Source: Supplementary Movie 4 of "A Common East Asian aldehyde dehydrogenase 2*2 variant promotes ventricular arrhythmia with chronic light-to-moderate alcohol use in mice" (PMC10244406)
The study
The authors compare wild-type mice with knock-in mice homozygous for ALDH2*2, a common East Asian variant encoding an inactive aldehyde dehydrogenase. Each genotype received a normal liquid diet or a 4% ethanol liquid diet for 7 weeks; heart electrical activity was then examined.

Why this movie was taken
It is the example for ALDH2*2 knock-in mice on the normal diet (no ethanol), one of four groups. The excised heart was Langendorff-perfused with warm Tyrode's solution, stained with the voltage-sensitive dye Di-4-ANEPPS, and given blebbistatin to reduce motion. The movie shows electrical activity after programmed electrical stimulation (the protocol used 20 Hz burst pacing of the left ventricle). Fluorescence reporting membrane potential was captured from the ventricular surface by a CMOS camera at 1000 frames/s. There is one panel: a coloured oval mapped area on black. The colour scale, orientation, playback speed and spatial scale are not given; many file frames are duplicates.

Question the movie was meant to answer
After programmed stimulation, how does electrical activity travel across the ventricular surface, and is its pattern orderly or disordered?

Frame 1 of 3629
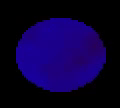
The ventricular surface of this ALDH2*2 mouse heart is a sheet of cardiomyocytes joined end to end by gap junctions. In such muscle, sodium current fires each cell's upstroke, current passing through connexin channels brings the neighbours to threshold, and potassium currents then repolarise the membrane, quickly in mouse. Cells just activated stay refractory for a while, so a normal beat sweeps across once and dies out. Di-4-ANEPPS in the membranes reports this voltage, while blebbistatin blocks myosin so that contraction does not distort the signal. Without ALDH2 activity, cells clear reactive aldehydes poorly, but this animal drank no ethanol, so the heart tests what the genotype alone does. Burst pacing probes whether slow conduction or uneven refractoriness lets a wave break and re-enter.

At this moment the mapped myocardium holds nearly one potential, with no steep boundary that would mark an activation front. The whole surface is probably resting between beats, although the unstated scale means a uniformly depolarised plateau can't be excluded until a wave appears. The faint patches toward one side are shallow and could be residual repolarisation differences, uneven dye or noise. A single frame can't yet show whether the rhythm is orderly.

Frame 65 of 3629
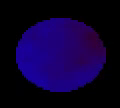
Myocytes along one margin of the ventricle are starting to change potential ahead of the rest, probably the first depolarisation of a new beat. The signal held steady for most of the interval, then shifted at that margin, around the faint patch seen earlier, and more weakly toward the centre, while the opposite side stayed at its earlier level. The file repeats frames and gives no playback speed, so the abruptness of the step can't be turned into a real rise time.

Sodium current in the leading cells would now be feeding charge through gap junctions into resting neighbours. The gradient is broad rather than a sharp front, as expected if the dye signal blends cells at several depths or has been smoothed. A wave arriving from deeper muscle or beyond the mapped edge would look similar, and without a scale, early repolarisation there is still possible. The earlier patch sits beside the starting site but was already there at rest, so it need not be part of the upstroke.

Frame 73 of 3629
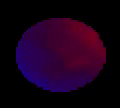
The depolarisation, if that is what this is, is recruiting muscle from the leading margin toward the opposite side. Cells that led have moved furthest along the same direction of change, the central myocardium has followed, and the far margin has begun to change but is clearly behind. This ordered gradient strengthens the reading of a new beat and makes noise or uneven dye unlikely as the cause. The shift comes as one quick step, so it probably represents a single camera sample repeated.

Leading myocytes are probably driving their neighbours through gap junctions, with each newly excited region becoming the current source for the next. The patch inward from the margin still stands above its surroundings, but its rise is no larger than that of the muscle around it. It therefore looks like a pre-existing offset carried along by the beat rather than a second arrival from deeper muscle or the Purkinje network. Much of the surface changes together, so transmural blending or smoothing probably widens the front. There is no sign of wave break or rotation so far, but one partial crossing cannot establish rhythm.

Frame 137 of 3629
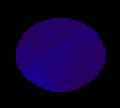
The ventricular myocardium has finished its upstroke, peaked across the whole mapped surface and gone on to repolarise. Cells at the far margin joined last and were among the most depolarised at the peak, when the leading margin had already begun to fall. The signal then dropped steeply nearly everywhere at once, rose a little again in part of the surface inward from the leading margin, and declined in smaller steps that are still under way. That quick arrival and slower return suit an action potential, with sodium current replaced by outward potassium current, and favour the lower level being rest.

Recovery did not retrace activation. The lower far side, among the last to fire, was among the first to return; the centre followed, and the muscle on its two flanks lagged. Mouse hearts normally have regional differences in action potential duration; the left ventricle's is longer than the right's, for example [PMC7953022]. Unequal potassium currents could produce such a spread here. The differences are shallow, though, and uneven resting signal could distort them. The rebound could be another layer repolarising late, or processing of the trace. No front turned back into recovered muscle, so re-entry is not evident here.

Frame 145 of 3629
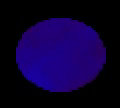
The ventricular muscle is still repolarising, and its regions are at different stages. The signal falls by one small, similar step across nearly the whole surface. That brings the centre back to about its level before the beat, while the two flanks remain clearly above theirs. Late potassium currents, including the inward rectifier, would be carrying these last cells to rest.

The step is nearly uniform, so it does not by itself narrow the gap between the oblique band that recovered first and its lagging flanks. This could be a real spread in action potential duration, though the contrast is shallow enough for baseline drift or filtering to contribute. Gap-junction current between neighbours would tend to even out such differences, leaving less of the steep recovery gradient that can break a wave. No new front appears in the recovering tissue, so this interval shows no re-entry, though one recovery phase can't establish a regular rhythm.

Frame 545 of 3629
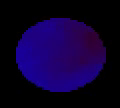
The ventricle has probably rested through diastole and is now starting a second beat. The slow flanks first finished repolarising, and the surface then held nearly steady for most of the interval, as expected when inward-rectifier potassium current clamps resting myocytes and sodium channels have time to recover. Only near the end did cells at one margin change quickly, apparently the margin that led the first beat. The shift grades into the centre while the opposite side remains at rest.

This return to a quiet baseline strengthens the reading of the lower level as rest. A repeated starting side suggests a stable source, such as conducted supraventricular beats or pacing, which this view can't separate. A lone circulating wave would normally keep some muscle active, so the surface-wide pause argues against sustained re-entry here.

A shallow patch inward from the leading margin persisted through rest, so its earlier lead may partly reflect uneven baseline signal rather than a second arrival.

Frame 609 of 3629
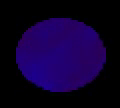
The ventricle has carried its second beat across the whole mapped surface and is now repolarising back toward rest. Depolarisation spread quickly from the leading margin through the centre while the far side was still rising. The lower far side then reached its own peak, as strong as any, when the leading margin had already fallen a long way. This is consistent with sodium current and gap-junction coupling recruiting it in turn.

The signal then fell sharply, partly rose again over much of the surface, and declined more slowly. The first beat also rebounded, so noise alone is unlikely. Fast transient outward potassium current followed by inward calcium current could produce a notch, as could different layers blending in the dye signal; residual motion or processing of the trace remains possible.

Part of the leading margin and the lower far side recover early, while muscle on the two flanks again lags. Repetition favours real regional differences in action potential duration, probably from unequal potassium currents, over baseline drift. They are shallow, and no front re-enters the recovered muscle: two similar beats now support an orderly rhythm.

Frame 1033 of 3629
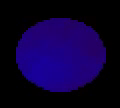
The ventricle has completed its second recovery, rested through another diastole, and is probably now starting a third beat. The leading side and centre returned first, the upper flank followed, and the edge of the lower flank came down last.

The resting signal then changed without a beat. About midway through the interval the familiar patch inward from the leading margin slowly lost its offset, and the upper and lower flanks drifted slightly the other way, while the surface as a whole kept the same average level. This happened well after repolarisation was over, so it can't be late recovery of those cells. No front crossed and nothing fired. Slow drift, small movement of the heart or uneven baseline correction is a likelier cause than a true change in resting potential, which inward-rectifier current holds tightly.

At the end, muscle at the leading margin shifted again while the centre and far side held. The shift is small, but it has the same starting side as the first two beats and comes after a similar number of file frames. Near-equal spacing would fit a regular source and leaves sodium channels time to recover. No wave circulates during the pause, though this beat still has to spread before it confirms the rhythm.

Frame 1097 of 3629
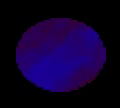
The ventricle has carried the third beat across the whole mapped surface and is now well into repolarisation, so the faint shift at the leading margin was a real onset. Sodium current and gap-junction coupling spread it quickly: the far side soon reached strong depolarisation, while upper muscle near the leading margin was already lower, probably because it fired first and had begun to recover.

The signal then fell steeply and more slowly afterwards, which suits fast transient outward current followed by slower potassium currents and waning calcium current. A brief rebound interrupts the fall, first near the leading margin and along the upper edge, then in the far side. It follows the order in which the muscle fired, which suits something locked to each region's own action potential better than one movement of the whole heart.

An oblique band through the centre recovers first and both flanks lag, as before. Fixed differences in potassium currents probably set this repeating pattern; fibre direction might shape the band, but that is a guess. The three onsets are nearly evenly spaced in file frames, and no front re-enters the recovered band, which strengthens the reading of an orderly rhythm.

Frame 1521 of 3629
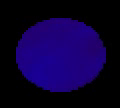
The ventricle has finished its third repolarisation and spent most of this interval at rest. The upper flank dropped back quickly and then flattened more slowly, while the edge of the opposite flank lagged longest before joining the rest. Such a tail fits outward potassium currents bringing the last myocytes down, with inward-rectifier current then holding them and gap-junction current evening out neighbours. Sodium channels would be regaining availability during this pause.

Muscle at and inward from the leading margin fell slightly below its level before the beat, came back up as the flanks settled, and then stayed much weaker than the offset it showed before the first two beats. An offset that can fade and partly return during rest is unlikely to be a fixed property of those cells, which favours slow drift or baseline handling.

Judging from the earlier spacing, a fourth beat is due about now. The patch has changed too little to call an onset. No wave crosses the resting muscle, so this third quiet pause again argues against sustained re-entry.

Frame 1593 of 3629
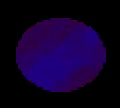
The ventricle has fired its fourth beat on schedule and is now late in repolarisation. Depolarisation appeared first at the usual leading margin while the far side was near rest, filled the upper side and centre, and then reached the far muscle, which peaked when the leading margin was already falling. That order is expected if sodium current and gap-junction coupling carry one wave across.

The two flanks and the centre then rose again by similar amounts, while the leading end and the lower far side kept falling, before the whole surface declined more slowly. A notch from transient outward current followed by calcium current would fit, as would deeper layers blending in; processing of the steep upstroke or residual motion is also possible.

The oblique central band again recovers first and both flanks lag, so the spread in action potential duration repeats from beat to beat. Four onsets are nearly evenly spaced in file frames, and no front turns back into the recovered band, which further supports an orderly rhythm rather than re-entry.

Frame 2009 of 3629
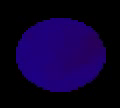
The ventricle has completed its fourth repolarisation and spent most of this interval in diastole. The upper flank fell quickly and then tailed off, and the edge of the opposite flank again recovered last, so the same order of recovery holds. Outward potassium currents probably brought these last myocytes to rest, where inward-rectifier current holds them while sodium channels regain availability.

Muscle at and inward from the leading margin behaved differently: it had already recovered when the flanks were still lagging, then shifted back up as they settled, and kept creeping upward with the centre for the rest of the pause. The average resting level therefore ends slightly higher than before this beat. A fixed uneven baseline or late repolarisation would not produce this. Baseline correction, drift of the dye signal or residual relaxation is more likely; slow diastolic depolarisation is possible but unusual in working ventricular muscle.

A fifth beat is due about now, yet the patch is too little changed to count as an onset. No wave crosses the resting muscle, so this fourth pause again fits discrete beats rather than re-entry.

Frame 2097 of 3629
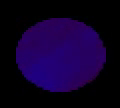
The ventricle has fired its fifth beat on schedule and is in late repolarisation. It began at the usual leading margin while the far side was near rest, then took most of the surface to strong depolarisation in one quick step. The far muscle was weaker at that moment and peaked next, as strongly as the leading side, when the leading margin was already falling. Sodium current and gap-junction coupling would account for that speed and order.

The signal then fell steeply everywhere. The far side, the lower far end of the oblique band and both flanks rose again, the centre rose slightly, and only the leading end of the band kept falling after an earlier, smaller rise. The rebound is therefore not confined to the flanks, and the muscle that fired first shows it first. A notch, delayed deeper muscle or a filtering effect tied to each upstroke would suit that better than whole-heart motion.

The oblique band recovers early despite sharing in the rebound, perhaps through stronger outward potassium current, and the flank edges are again last to return. No front re-enters the recovered band, so five similar, nearly evenly spaced beats favour an orderly rhythm in this heart.

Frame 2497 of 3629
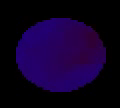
The ventricle has finished its fifth repolarisation, rested through diastole and is probably starting a sixth beat. The upper flank returned to rest early and the edge of the opposite flank later, while muscle inward from the leading margin shifted back to its resting offset.

The surface did not settle to the level it held before the fifth beat. Its average rest is now clearly higher and creeps up further during the pause, most in the centre and inward from the leading margin. True depolarisation of resting muscle by this much would inactivate sodium channels and weaken or slow the next upstroke. Slow drift of the dye signal or its baseline correction is the simpler reading, to be tested by whether the coming beat is smaller.

The oblique band had dipped below this new diastolic level before settling. Resting muscle sits near the potassium equilibrium potential, leaving little room for true hyperpolarisation, so drift or filtering probably contributes. At the end a step appeared at the leading margin and graded into the centre, with the far side still at rest. It comes close to the expected time, so a regular source again fits. No wave circulates through this fifth full pause, which continues to favour an orderly rhythm over sustained re-entry.

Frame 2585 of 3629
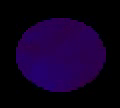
The ventricle has carried its sixth beat across the whole mapped surface and is in late repolarisation, so the step at the leading margin was a real onset. Sodium current and gap-junction coupling depolarised the leading side first, then the whole surface strongly. The far side stayed high while the leading side and flanks had already dropped, as expected of muscle that fired last. The beat is as large as earlier ones despite the raised resting level, which favours signal drift over a loss of resting potential.

The leading side rose slightly again while the far side was still falling; the far side then fell and made its own rise one step later. The rebound thus follows activation across the surface, which suits a notch followed by calcium current, delayed deeper muscle, or filtering of each upstroke, and makes motion of the whole heart less likely.

The raised rest toward the centre partly hides the oblique band this time, but the muscle along it is again closest to its own resting level and the flank edges are furthest from theirs, probably from weaker outward potassium current. No front turns back into the recovered band, so uneven recovery still produces no visible re-entry here.

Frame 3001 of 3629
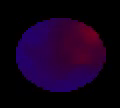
The ventricle has finished its sixth repolarisation, rested through diastole and is now starting a seventh beat close to the expected time. The upper flank returned to rest early, while the edge of the lower flank sank slowly for longer. The surface then held almost unchanged for most of the interval, still at the raised average level reached after the fifth beat, leaving time for sodium channels to recover. The voltage signal then rose clearly at the usual leading margin and graded into the centre, while the far side and the lower flank stayed near rest. Sodium current there is probably driving charge through gap junctions into resting neighbours. The lower flank's delay beside already active muscle suggests uneven spread, perhaps from fibre direction or deeper layers.

A second maximum lies exactly where the shallow patch sat throughout rest. The rise itself falls off smoothly from the margin through that patch to the centre, so the arriving depolarisation is adding to a resting offset and not starting at a second site. With the starting side and spacing repeated and another quiet pause, the rhythm still appears orderly, without sustained re-entry.

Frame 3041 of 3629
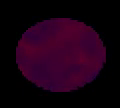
The ventricle has carried its seventh beat across the whole surface as one wave and begun repolarising. Depolarisation filled the leading side and centre while the far margin and lower edge lagged. The lower far margin then peaked as the leading muscle was already falling, and as strongly as the leading side had, as expected when sodium current and gap-junction coupling recruit cells in turn.

The far side then fell sharply and rose again before declining, while the leading side showed at most a slight, earlier rise. A rebound that follows activation order would suit a notch from transient outward then calcium current better than simultaneous motion, though delayed deeper muscle or filtering of each steep upstroke remains possible.

The mottled recovery is shallow and is laid over an uneven resting signal, so its patches should not be read directly as differences in action potential duration. No front turns back into the muscle that fired first.

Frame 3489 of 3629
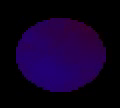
The ventricle has finished its seventh repolarisation, rested through diastole and is probably firing an eighth beat. Muscle beside the centre on the leading side looked the most depolarised late in recovery, but it was only back at the raised level it had held before the beat. Judged against each region's own rest, the oblique band again recovered first, and the flanks, especially the lower one, came down last. The recovery order is therefore the same as before, probably set by unequal potassium currents.

Early in the pause the resting pattern then changed without a beat, as it did before the third one: the offset inward from the leading margin faded, and the flanks and upper edge drifted up, with the average level nearly constant. No front accompanied this, so slow drift or small movement is likelier than a change in the cells' resting potential.

The surface then held nearly still until, near the expected time, the signal rose at the usual leading margin and graded into the centre, with the far side still at rest. Sodium current there is probably starting to excite coupled neighbours. With the starting side and timing repeated and no wave circulating through the pause, the rhythm remains orderly and shows no sustained re-entry, although this beat has yet to cross the surface.

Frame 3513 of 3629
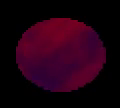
The ventricle has carried its eighth beat across the whole surface, so the onset at the leading margin was real, and early repolarisation is under way. Sodium current and gap-junction coupling first depolarised the leading side and part of the centre while the lower far side lagged well behind. The far side then reached strong depolarisation as the leading margin was already falling, so the wave crossed in the usual direction.

The signal next dropped steeply, remaining highest along the far and lower edges, as expected of muscle excited late. The upper edge and, more weakly, the centre then rose again, while the far muscle was still falling or had just stopped. The muscle that fired earlier thus rebounds earlier, in keeping with the seventh beat. A notch from transient outward then calcium current remains plausible, as do delayed deeper muscle and filtering of the upstroke.

The uneven recovery again outlines the oblique band, but no front turns back into the leading muscle. This remains an orderly single crossing without visible re-entry.

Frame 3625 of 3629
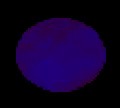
The ventricle has nearly completed its eighth repolarisation, and the recording ends with the muscle settling towards rest. The far edge, which fired last, first made its own small rebound while the rest was falling. Most of the fall came early, then slowed, as expected when outward potassium currents bring myocytes near rest and inward-rectifier current takes over. The oblique band recovered first. Its leading end was ahead, as suits muscle that fired first, but its lower far end followed closely despite firing late. Action potentials there are therefore probably shorter, perhaps from stronger outward potassium current. The upper flank lagged, and the edge of the opposite flank was last to return. Measured against each region's own rest, this order held in all eight beats.

No front re-entered the recovered band. Eight similar, nearly evenly spaced crossings separated by quiet pauses support an orderly rhythm after stimulation in this ethanol-free ALDH2*2 heart. The next beat would fall after the recording ends. One short recording can't exclude arrhythmia susceptibility or separate genotype from ethanol effects without the other groups.

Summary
Ventricular myocytes are joined by gap junctions, so sodium-current upstrokes in one region excite the next. Potassium currents then repolarise the membrane, and refractoriness normally ends each wave. Di-4-ANEPPS reported this voltage.

The surface was near rest at frame 1. Eight beats followed, with onsets near frames 64, 547, 1030, 1527, 2017, 2500, 3003 and 3487, about 490 file frames apart. Every one appeared first at the same margin, graded through the centre and reached the far side last, some 6–9 file frames later; the far side then peaked as strongly as the leading side while the latter was already falling. The signal fell steeply, rose briefly and then declined, returning three-quarters of the way in about 55–60 file frames. Judged against each region's own rest, an oblique band recovered first and its flanks last in all eight beats. Long quiet intervals separated the beats. The resting signal was not constant: its pattern shifted without any beat (around frames 720–820 and 3200–3260), and its average rose across the recording, most around the fifth beat. Beat size did not fall steadily with it. File-frame times cannot be converted to milliseconds.

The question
Activity travelled as discrete, repeated waves from one margin to the opposite side, and its pattern was orderly. Crossings such as frames 64–78, 1030–1044, 3003–3018 and 3487–3501 show the direction, and the near-rest intervals before each onset argue against sustained re-entry. The contrast with the paper's ethanol-fed ALDH2*2 example is plain: there the surface is never quiet and fronts keep circulating. The normal-diet wild-type example behaves like this heart, with single crossings and long pauses. Uneven recovery let no visible front turn back.

The movie answers the pattern question fairly clearly for this heart and this view, but only partly as physiology. Smooth gradients limit wavefront detail, conduction speed is unavailable, and regularity alone doesn't identify the source. One heart per group cannot show genotype or ethanol effects, or exclude inducible arrhythmia.

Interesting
First, the oblique band recovers before its flanks, and its lower far end recovers early despite firing late. Three-quarter recovery took about 37–45 file frames along the band, 67 in the upper flank and 80–100 at the lower flank's edge. Action potentials in the band are probably shorter, perhaps from stronger outward potassium current; in mouse, action potentials normally differ between ventricles, the left being longer [PMC7953022]. I'm confident in the repetition but unsure of the cause, because slow tails at the edge may include drift. Action potential duration maps with raw traces, microelectrodes and regional potassium-current recordings would test it.

Second, the signal rises again about 25 file frames after local activation in most beats, earlier where muscle fired earlier, and smaller alternating steps continue through the decline. The wild-type heart shows much the same, so this is not specific to ALDH2*2. Timing locked to local activation argues against whole-heart motion. A transient-outward/calcium-current notch, delayed deeper muscle, or ringing from temporal filtering of the steep upstroke all remain possible. Unfiltered traces, transient-outward or calcium-channel blockers, and transmural electrodes would separate these.

Third, the resting level climbs without a steady loss of beat size, and the wild-type heart climbs too. Dye or baseline drift is therefore likelier than real loss of resting potential, and absolute colours should not be compared between beats; a ratiometric dye signal would settle it.

Fourth, the shared starting side and even spacing suggest one stable source. The paper's arrhythmia example in ethanol-fed wild-type cycles about every 53 file frames, nine times faster. If the movies share a time base, these beats are far too slow to be the 20 Hz burst itself, so recovered supraventricular or slow focal rhythm is likelier. That is a guess; a simultaneous ECG, atrial mapping and a stimulus record would identify the source.

